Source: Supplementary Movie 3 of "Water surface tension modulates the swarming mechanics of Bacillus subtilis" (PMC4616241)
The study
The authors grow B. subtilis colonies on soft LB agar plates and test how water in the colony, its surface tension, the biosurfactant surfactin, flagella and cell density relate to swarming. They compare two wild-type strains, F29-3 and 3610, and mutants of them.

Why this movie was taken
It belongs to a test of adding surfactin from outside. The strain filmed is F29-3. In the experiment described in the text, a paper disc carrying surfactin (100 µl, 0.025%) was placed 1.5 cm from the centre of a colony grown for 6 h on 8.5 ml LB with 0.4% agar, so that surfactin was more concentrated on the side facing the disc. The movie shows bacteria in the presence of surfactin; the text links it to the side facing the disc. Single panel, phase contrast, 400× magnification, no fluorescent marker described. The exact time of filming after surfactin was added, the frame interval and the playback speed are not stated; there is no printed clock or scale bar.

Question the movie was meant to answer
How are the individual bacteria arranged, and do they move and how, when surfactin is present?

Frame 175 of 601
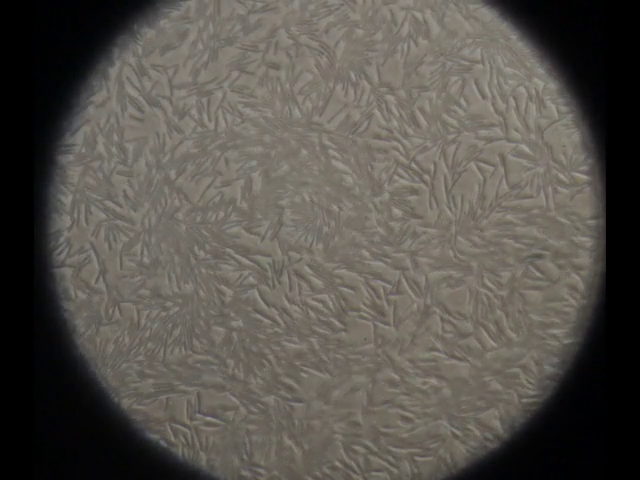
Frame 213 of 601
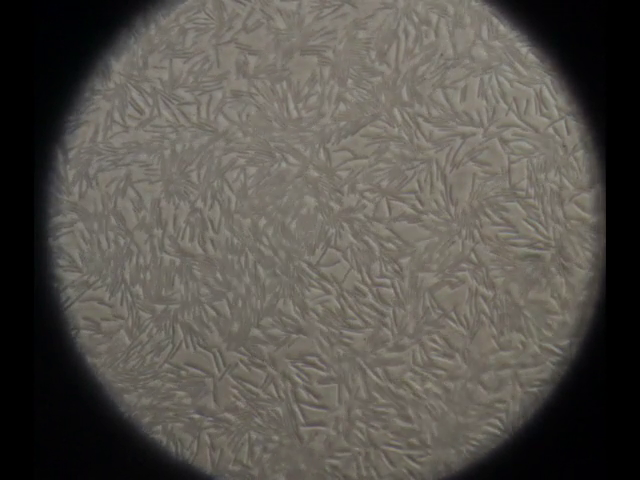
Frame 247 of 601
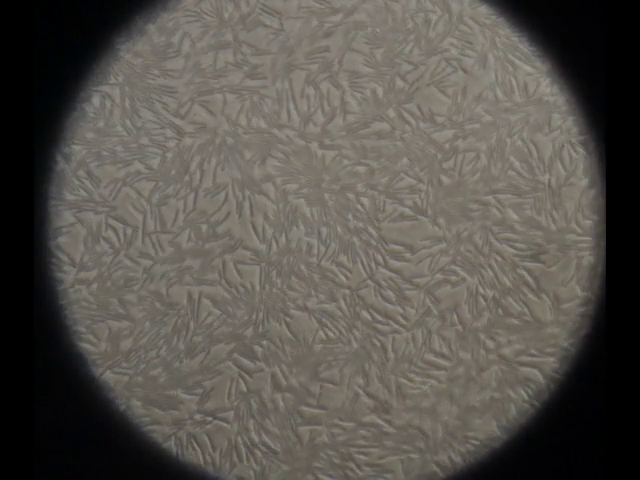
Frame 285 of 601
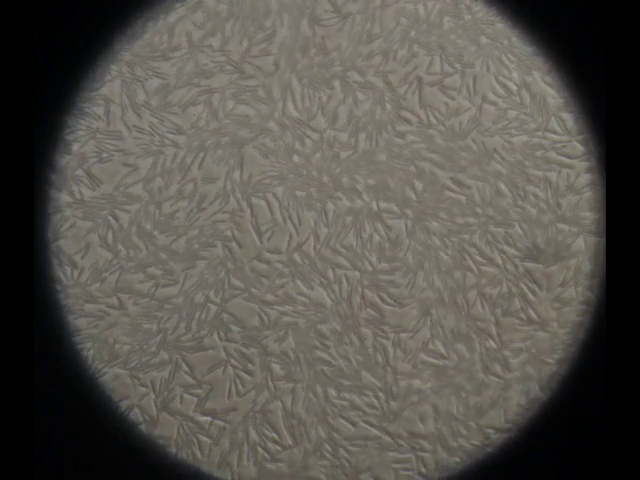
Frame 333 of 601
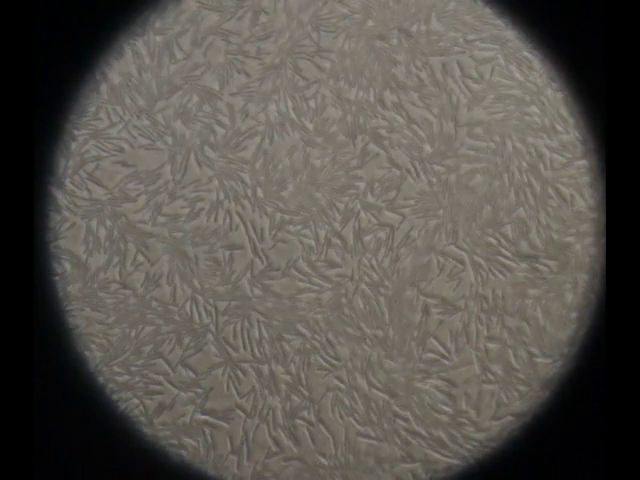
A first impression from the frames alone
Mobility looks inverted: sparse rods stall while crowded rods move. Seen: several of the slowest cells border open space (pocket rim at about 172-258, small fan at about 309-400), although they have free room, while crowded neighbours rearrange. Known: simple jamming predicts the opposite, with dense cells slowest. In B. subtilis 3610 swarms isolated cells can stop where liquid is depleted. Inference: crowding may carry or share the liquid needed for swimming, so motility here could be cooperative even with surfactin supplied. This is notable because added surfactin is expected to ease wetting. A bias must be excluded: slow cells look sharp and fast cells blur, so crowding can be overestimated where motion is fast.

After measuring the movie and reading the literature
Some swarming bacteria pause while neighbours stream past
In one film of a thin Bacillus subtilis swarm given surfactin, small groups of rods pause while the rest of the field streams, but the long pauses are not found more often among sparse rods: only 55 of 120 were sparser than the typical still patch.

A swarm in a thin film can fail in two opposite ways: crowded rods may jam, or isolated rods may lose the fluid they need. The first reader saw still rods beside open space and proposed the second.

The evidence against comes first. I collected 131 separate stalls, patches that kept their pattern for 30 file frames, and ranked 120 of them against equally still, equally sharp patches near the same time. Only 55 of 120 were sparser than the median; 26 fell in the sparsest quarter and 29 in the most crowded. Stricter cut-offs gave 28 of 72 and 15 of 33. The long stalls are therefore not biased to sparse rods. An earlier list of 24 suggested a slight bias, which the larger count does not uphold.

The stalls themselves are real. The field's pattern correlation normally falls to about 0.04 within 30 frames, while the fan holds 0.87-0.89. Of the two examples given, the pocket is sparse at frames 175-191, but the fan core is crowded, with more dark cell body than 83-95% of still patches. The pocket is ordinary after about frame 207. Fast cells lie close to every stall, but also close to 299 of 300 random places, so that contrast means little.

Some measurements favour the reader. Mean brightness, which smearing leaves unchanged, shows emptier patches changing slightly less over short times, in 11 of 11 time blocks. The rank correlation is 0.157, or 0.087 after allowing for contrast, and nothing is left at 30 frames. A strict open-area measure gives longer stalls in open patches, shrinking to a partial correlation of 0.057 once quiet neighbours are accounted for. So a weak short-time effect may exist; an inversion of mobility was not shown. Stalls also recur at some sites (rho 0.27 in the inner field), which could be sticky spots or uneven focus.

The cause is untested. Film height, flagella and single-cell speeds are not visible, and there is no matched film without surfactin; the other two movies do not resolve cells. The source paper reports rafts in a 14 µm layer and shows no motion in Figure 5.

The proposed biology is in print: Jose et al. showed that isolated 3610 swarmers stop when locally short of liquid and that speed rises with neighbours. Short raft jams are also known. What remains here is ordinary: brief stalls of mixed cause in one movie.

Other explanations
1. Local fluid loss with cooperative wetting, the reader's idea (about 20% as the main cause of these stalls). For: the weak associations above and direct evidence in 3610 (PMC11623706). Against: 55 of 120 events sparse, fan core crowded. Tests it needs and which cannot be run here: film height or DIC slope, short-exposure tracking, matched film without surfactin.
2. Raft jams (not exclusive; likely for crowded stalls such as the fan). For: dark-body rank 83-95%; 1-2 s jams reported (PMC7963483). Against: as many long stalls are sparse as crowded, so jamming is not the whole story.
3. Apparent inversion made by smear and contrast only (about 15% that nothing more is present). For: blur test, contrast halves the effect. Against: linear blur does not change brightness; small partial effects survive.
4. Fixed sticky sites or non-motile cells. For: site stall occupancy correlates between halves, rho 0.33 without the mark and 0.27 in the inner field. Against: focus or remaining dust could do the same; pocket and fan later rearrange. Not excluded.
5. Deeper film or a second cell layer under streams would also lower brightness. Not separable.

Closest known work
PMC11623706 (opened; Jose et al. 2024): B. subtilis 3610, coverage 0.3; isolated swarmers are temporarily immobile, speed rises with neighbour number, stops go with local liquid loss and open flagella. Same: brief stalls, still cells sharp and moving ones smeared. Differs: no added surfactin, lower coverage, single-cell tracking, and a clear density trend that the long stalls here do not show.
PMC7963483 (opened by keyword): raft jams of 1-2 s above about 60% coverage, under a kanamycin gradient.
PMC4616241 (source, opened): rafts, no stalls.
PMC4613199, PMC6881698 (search hits only): fluid flow over swarms.
Left as new: only that brief stalls also occur in F29-3 with surfactin added, in one movie without control.

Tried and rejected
Temporal standard deviation maps: gaps look still because they lack texture. Edge-free area over all windows: sign set by blur. First stall list: contaminated by a fixed mark near (220,420). The 24 longest stalls, ranked over the whole movie, median gap rank 60%: suggestive, not upheld by 120 events ranked near their own time. Static-open area alone: partly circular, replaced by partial correlation. Closeness to fast streams: same at random places. Speeds and times in seconds: frame interval unstated.

